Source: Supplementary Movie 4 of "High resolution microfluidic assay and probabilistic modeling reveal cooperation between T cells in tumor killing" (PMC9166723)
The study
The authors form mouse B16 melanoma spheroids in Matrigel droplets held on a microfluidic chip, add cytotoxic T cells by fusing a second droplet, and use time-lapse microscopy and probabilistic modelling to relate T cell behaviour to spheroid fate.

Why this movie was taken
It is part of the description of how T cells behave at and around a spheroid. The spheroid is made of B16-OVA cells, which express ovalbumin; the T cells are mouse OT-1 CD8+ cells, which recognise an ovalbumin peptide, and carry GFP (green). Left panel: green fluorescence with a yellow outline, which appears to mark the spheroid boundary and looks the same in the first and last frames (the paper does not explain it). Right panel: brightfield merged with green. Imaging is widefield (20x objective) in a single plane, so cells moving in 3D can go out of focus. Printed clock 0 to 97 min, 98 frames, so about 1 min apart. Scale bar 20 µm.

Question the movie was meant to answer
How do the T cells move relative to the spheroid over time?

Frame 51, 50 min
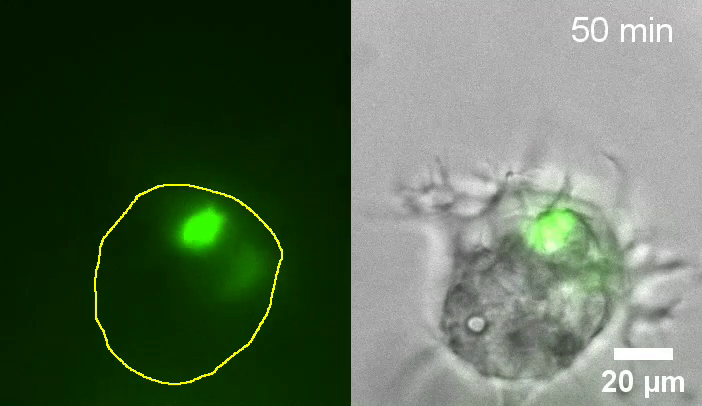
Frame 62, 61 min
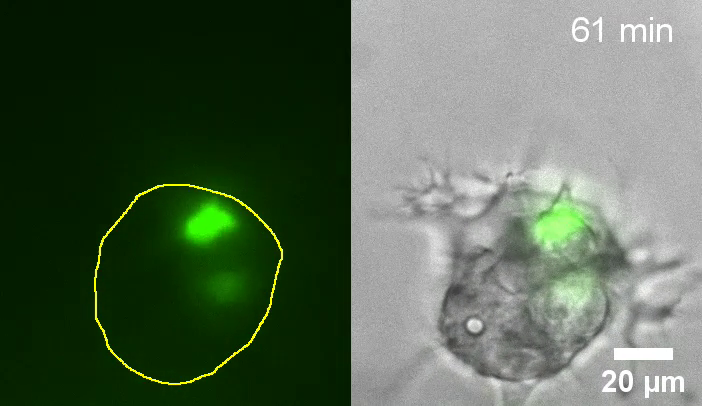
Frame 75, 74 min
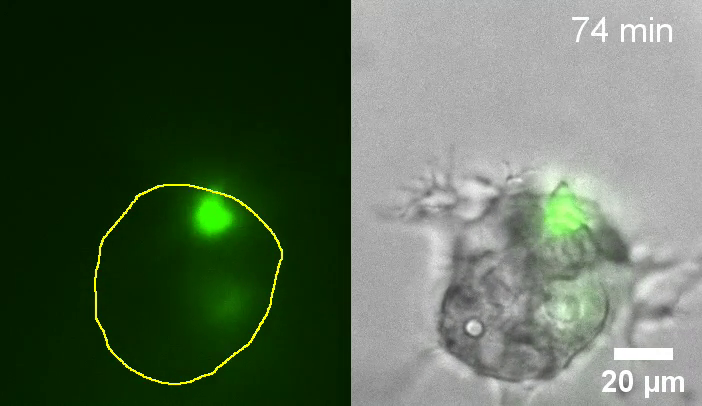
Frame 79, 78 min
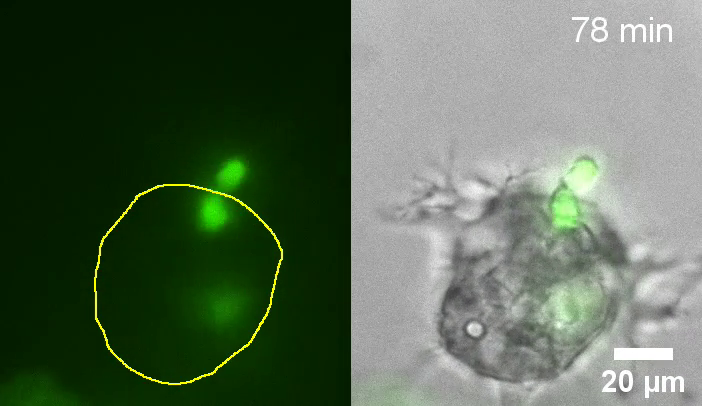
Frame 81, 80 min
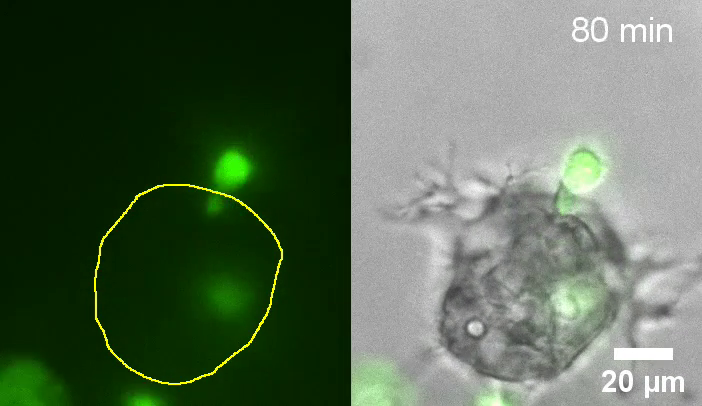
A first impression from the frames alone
The margin is tented to a point long before the T cell leaves beside that point. Seen: dark lines over the first T cell converge toward a peak from about 47-50 min. The tent persists through 74 min, the GFP process emerges beside its tip at 76-77 min, and the tent shrinks to a thin stalk by 80-83 min. The deformation therefore precedes exit by roughly 25 min. Inference: the T cell may push up or pull on the covering tumour layer and slowly prepare an exit. Alternatively, a melanoma protrusion or matrix strand was already pulling the margin outward and offered a weak point. A very slow preparation followed by a minutes-long exit would suggest that opening the gap, not crawling, limits departure.

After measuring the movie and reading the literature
T cell left beside an existing spike
In the one exit filmed, a dark spike stood at the later exit site from the first frame, when the T cell was more than 20 µm from its tip; the spike's base broadened slightly over the last 10 to 20 minutes and abruptly two to three minutes before the T cell squeezed out beside it.

What cannot be tested comes first. There is one exit, in single-plane widefield, without a tumour label. Cause, depth and preference for the site are therefore untested.

A T cell sits inside the outline of a melanoma spheroid and leaves at 77-81 min. The first reader saw the margin above it drawn to a point from about 47 min and proposed slow preparation. The pointed structure is real, and the cell emerges beside its tip. But a dark stalk already stands there in the first frame, with the T cell's bright edge about 29 µm from its tip. Its base can be followed in every frame tested between 17 and 42; its outer part, however, jumps by 5-7 px at frames 27-29, so that portion may have been replaced or refocused. Much of the tent's apparent appearance is the stalk coming into focus.

The structure does not gain height while the cell waits: its apex sinks between frames 55 and 71, partly with the drifting spheroid. Its width is less clear-cut. At a fixed image row the legs stay 10-13 px apart to frame 72, but at fixed depth below the apex they spread from 9 to 12-13 px between frames 59 and 72, and green signal in the tent rises from frame 49. So a slow T cell contribution to widening is possible, as is a change of focus. An abrupt phase follows: at frames 74-75 the legs spread to 20-22 px and the apex lifts 2.7 µm while the shoulders move at most 0.3 px. Breakout comes two to three minutes later, and the green area outside rises from 4% to 97% in five minutes. The structure then narrows to a stalk.

Tents do not require a T cell: Movie 2 has a cap with internal lines and spikes without green signal. That movie has no complete exit at the sampling used. In the main movie 9, 9 and 11 dark features cross a ring just outside the margin in three frames, so leaving beside one may be chance.

The best-supported reading is a pre-existing spike, probably tumour, whose base the T cell widened late. The paper treats leaving as a rate; its six figures and supplementary text do not describe the margin at exit. Nearest is the finding that endothelial protrusions present beforehand mark neutrophil crossing sites. What remains new is one similar-looking event at a tumour spheroid.

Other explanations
(a) Slow tenting of the margin by the T cell alone. For: broadening at fixed depth over f59-72 and rising GFP in the tent box. Against: stalk in place from f1; apex does not rise before f74. About 10% as the origin of the structure; a slow contribution to its widening, over about 10-20 min, is not excluded.
(b) A protrusion or strand supplied a weak point and so determined the exit. For: exit immediately beside it. Against: 9, 9 and 11 dark spikes or features cross a ring 8-14 px outside the outline at f1, f50 and f74, so leaving near one by chance is likely. Causation about 10%.
(c) Focus or projection. For: single-plane widefield; stalk sharpens in f26-40; outer part jumps at f27-29. Against: abrupt widening and narrowing accompany the cell's passage with still shoulders. About 10% for the late phase; it probably explains much of the apparent appearance of a tent at 36-50 min.
(d) T cell on, not under, the surface. Not excluded, about 15%; it overlaps with the best explanation.
(e) Gap opening rather than crawling limits departure. Untested with n=1.

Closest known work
Nearest: PMC8437435 (opened). Endothelial junctional protrusions exist at the diapedesis site before neutrophil adhesion, and neutrophils cross underneath. Same: a structure present beforehand at the exit site. Differs: endothelium, neutrophils, quantified, with Rac1 manipulation. Left as new: one T cell leaving a tumour spheroid beside a spike, with no evidence of preference.
PMC10605924 (opened): carcinoma spheroids extend long contractile protrusions; no T cells.
PMC8039384 (opened): review of transendothelial migration, called a rate-limiting step.
PMC10740932 (opened): CTLs in B16 spheroids; no exit imaging in the matched passages.

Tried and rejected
Origin of the structure by T cell tenting: made unlikely by the stalk at f1. My first version said leg spacing was flat to f72; that holds only at a fixed row, and measuring at fixed depth below the sinking apex shows 9 to 12-13 px, so the claim is withdrawn. It also called the track near-continuous: true at the base, but the outer part jumps. Margin drift as cause of the late widening: rejected. Tip-to-GFP gap as a steady approach: not monotonic (11.5 µm at f37, 14.6 at f43, 12.9 at f49) because the tip measure shifts with focus. Right-spike drift in a check was invalid (static scale bar in crop); repeated in a check. Apex before f55 unstable and not used; fixed-depth spacing missing at f56-58 and f73-74. The spike count is automated and includes any dark feature on the ring, not only protrusions. Second exit: none in Movie 2 at the sampling used.

